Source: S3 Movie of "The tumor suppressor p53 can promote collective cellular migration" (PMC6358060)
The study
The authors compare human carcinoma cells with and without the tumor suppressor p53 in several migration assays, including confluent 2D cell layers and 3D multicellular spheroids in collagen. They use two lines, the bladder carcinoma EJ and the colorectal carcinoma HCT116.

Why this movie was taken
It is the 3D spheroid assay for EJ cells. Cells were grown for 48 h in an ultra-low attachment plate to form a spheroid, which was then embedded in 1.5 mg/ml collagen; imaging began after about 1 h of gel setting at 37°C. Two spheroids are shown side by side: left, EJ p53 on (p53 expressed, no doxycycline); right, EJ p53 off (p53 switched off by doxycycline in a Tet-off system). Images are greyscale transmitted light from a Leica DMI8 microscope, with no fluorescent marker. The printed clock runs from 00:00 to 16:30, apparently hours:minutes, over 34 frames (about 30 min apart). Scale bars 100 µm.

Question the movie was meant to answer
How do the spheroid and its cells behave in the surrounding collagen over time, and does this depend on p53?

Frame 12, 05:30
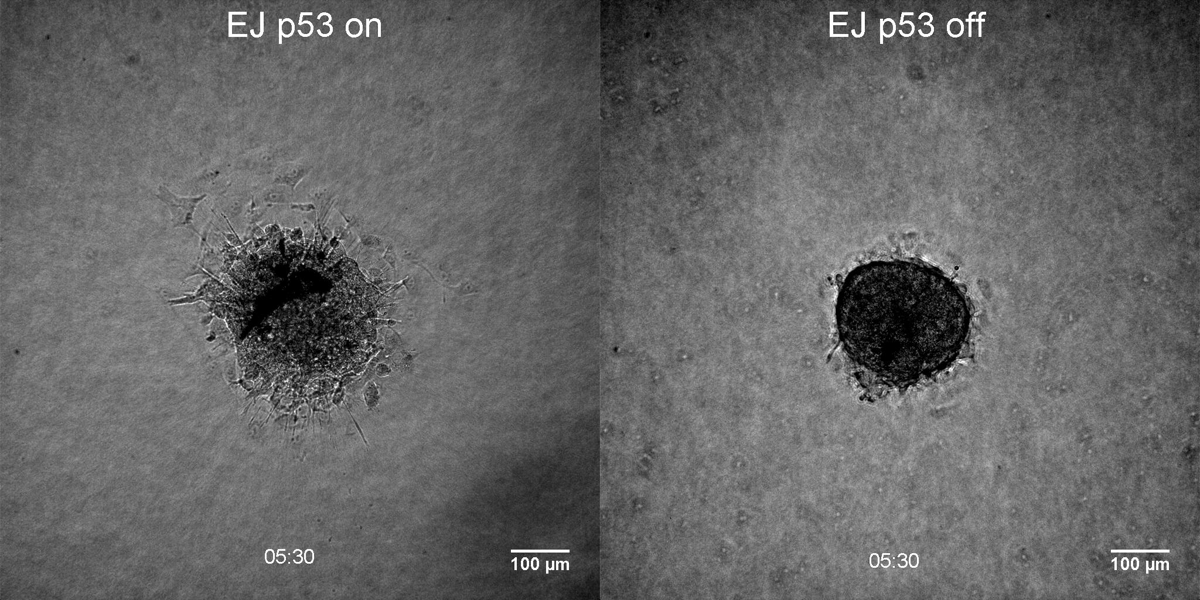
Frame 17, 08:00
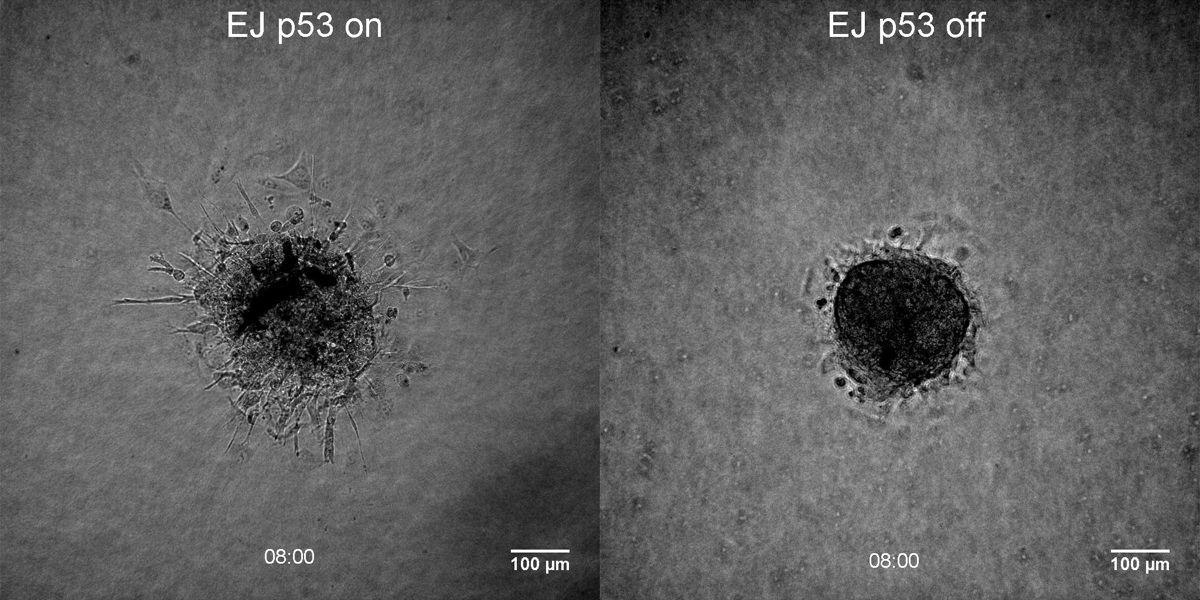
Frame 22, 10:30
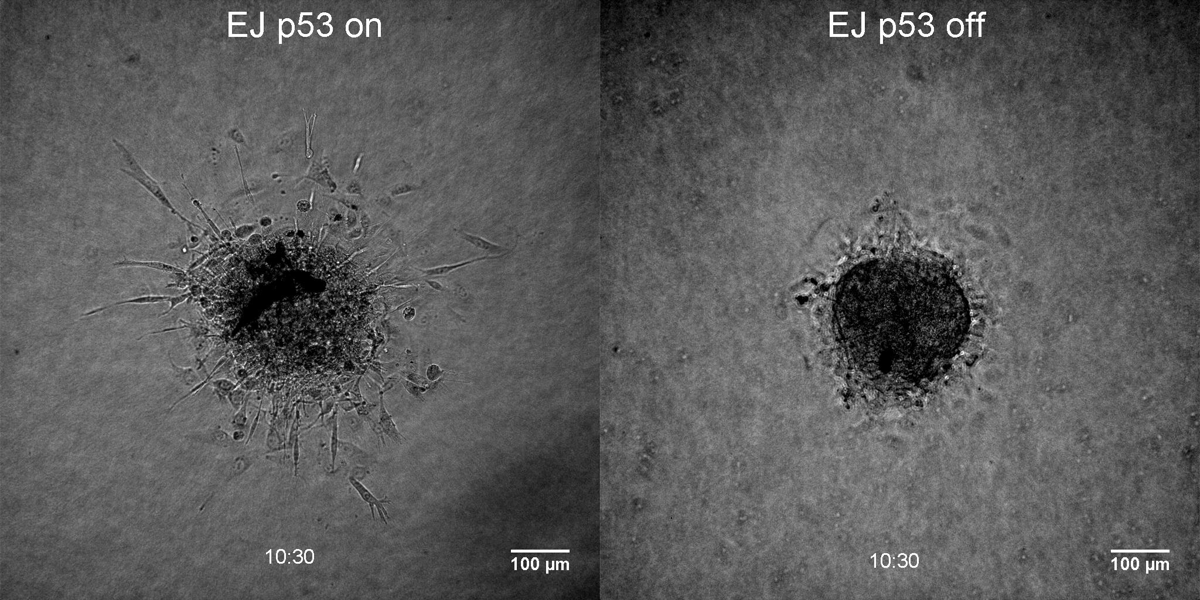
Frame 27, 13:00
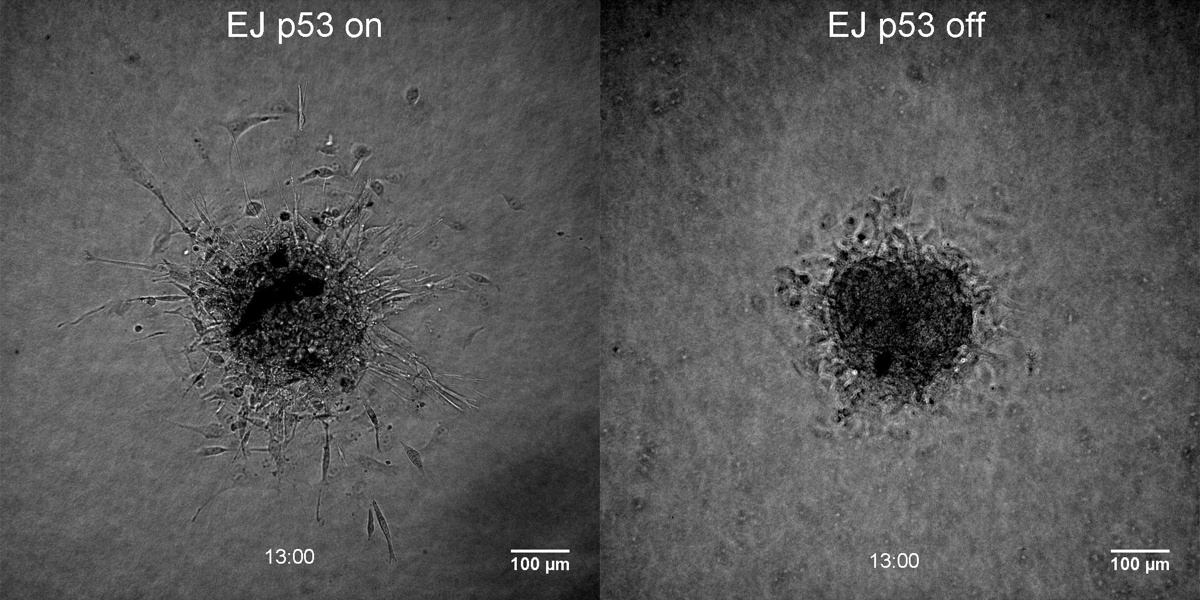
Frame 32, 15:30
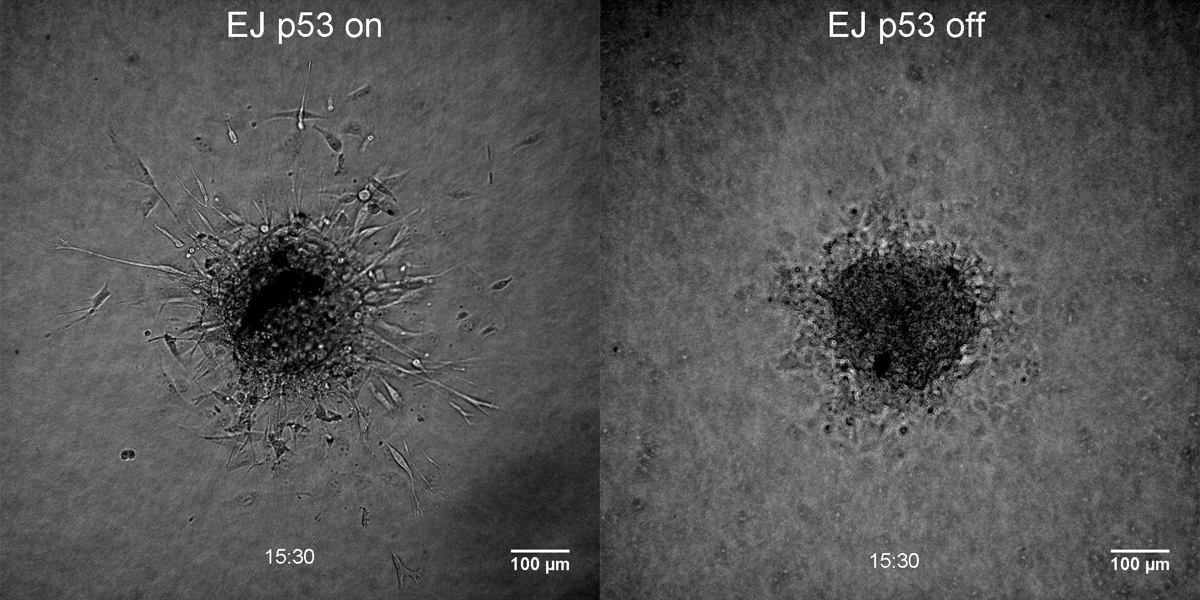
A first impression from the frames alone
The p53-off cells appear first in another plane while the in-focus margin is still sealed. Seen: blurred, broad, curved cells lie outside the core from about 03:30-08:00 while the focused border is still a crisp dark line. Later they form a cobblestone-like apron of flat outlines, largely still out of focus. Inference: early exit may occur at one pole, such as a lower surface touching the dish or a gel interface, with cells crawling as a 2D sheet beneath or above the core. Then the p53-off outgrowth may be partly monolayer spreading, and spheroid height in the gel would confound the p53 comparison. It might instead be a real preference for cohesive exit at one pole.

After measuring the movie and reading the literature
Many escaping cells lie outside the focal plane
Around the one filmed tumour-cell ball lacking p53, most of the outermost escaped cells are at a different depth from the focused edge, perhaps crawling along the bottom of the dish or gel; flat cells also surround the p53-expressing ball, so a known pitfall of the assay is likelier than an effect of p53.

Limits first. Whether these cells touch a surface needs a z-stack with a marked dish; the movie has one focal plane and one spheroid per p53 state. My single optical test of which side of focus they lie on failed when counted object by object.

When a ball of tumour cells is embedded in collagen, cells can enter the gel or creep along a nearby surface. A single plane cannot separate these, so the reader's concern is sensible.

Seen: the blurred apron is real. From 03:30 soft-edged cells lie beyond the crisp rim of the p53-off spheroid, and by 08:00 they surround it. Of the objects detected beyond the core, 11 of 15 at the last frame are blurred, against 0 of 29 in the p53-on panel. Zone measurements and synthetic blur agree. The title overstates the order: two sharp protrusions are present by 01:30-02:00 and an in-focus group leaves at lower left in frames 6-9, so the margin is not sealed and the blurred cells are not first. All eight sectors are involved by frame 16.

Is this a p53-off behaviour? Probably not. The p53-on spheroid also has flat spread cells early. In the one other spheroid movie, the blurred cells beyond a sharp rim belong to the p53-positive HCT116 spheroid.

Inferred: both EJ spheroids may sit low in a soft gel, with some cells creeping along the bottom and the two movies focused at different heights. When p53-on focus slips, sharpness falls near the core while detected peripheral objects keep most of theirs, suggesting several depths. Against this, the p53-on outer zone as a whole also softens, and those objects mix flat cells and spindles. Cells inside the gel at other depths remain a serious rival.

The paper describes pipetting spheroids into liquid 1.5 mg/ml collagen without a base layer or depth scoring. Its index is a projected area. The Fig 6A p53-off panel matches this movie at 16:30, although the legend says 24 h, and its outline includes blurred cells. The paper counts them without discussing their depth. Any bias could run either way.

The pitfall is in print: a protocol warns that collagen below 3 mg/ml lets spheroids sink and invade along the well bottom, and confocal images elsewhere show A549 cells doing so under collagen while H1299 invade in 3D. What is left is only whether p53 changes cohesion within such a layer, which is untested here.

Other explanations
(a) Cells in collagen at several depths, out of a single focal plane: about 30%. For: any equator-focused image of 3D outgrowth has blurred cells; 4 of 15 detected off objects at frame 34 are sharp, and so are early protrusions. Against: the outer apron looks broad and non-spindle, unlike the p53-on spindles (by eye). 
(b) Cells on an upper gel or medium surface: about 10%. For: the side of focus is undetermined. Against: a spheroid placed in liquid gel tends to sink. 
(c) A p53-off-specific cohesive exit at one pole: about 5%. Against: flat cells in p53-on; the blurred pattern occurs in HCT116 p53+/+; 8 of 8 sectors raised. 
(d) Focus drift creating the apron: unlikely. The apron grows outward frame by frame while the rim stays crisp through about frame 17 and lateral shift is small; a slow axial drift cannot be fully excluded, since the rim darkens in frames 4-8.

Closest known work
Nearest: PMC8271177 (passages opened), a spheroid-in-collagen protocol: below 3 mg/ml spheroids may sink to the slide, and spheroids too close to the bottom 'show invasion along the bottom of the well', with a brightfield example. Same: method, weak gel, suspected phenomenon. Differs: HeLa, no p53 comparison. Left as new: only that the EJ p53 spheroid comparison may be affected, which is untested. 
PMC5327465 (passages opened): A549 clusters invade pseudo-2D along the bottom surface under collagen, H1299 in 3D, by confocal. Same: two modes in one assay. Differs: surface-formed clusters, other lines. 
PMC8378843 (passages opened): A549 spheroid outgrowth from 4-16 h differs between plastic and collagen. Differs: seeded on the substrate. 
PMC4917829, PMC10390472, PMC4673294, passages opened: invasion variability, imaging depth, HCT116 dissemination; none addresses bottom crawling in what I read. 
PMC6358060: the source.

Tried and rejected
The defocus-sign argument for cells below focus: suggested by zone skew, not upheld per object. One-sided exit: 8 of 8 sectors raised by frame 16. Lateral drift and falling exposure as causes. Ratios in low-signal zones (off 35-60 px before frame 21, 60-100 px before frame 29) and for HCT116 p53-/- were unstable and not used. Off core area rises from 11,600 to 15,367 px, not diagnostic. Searches found no p53-specific version.

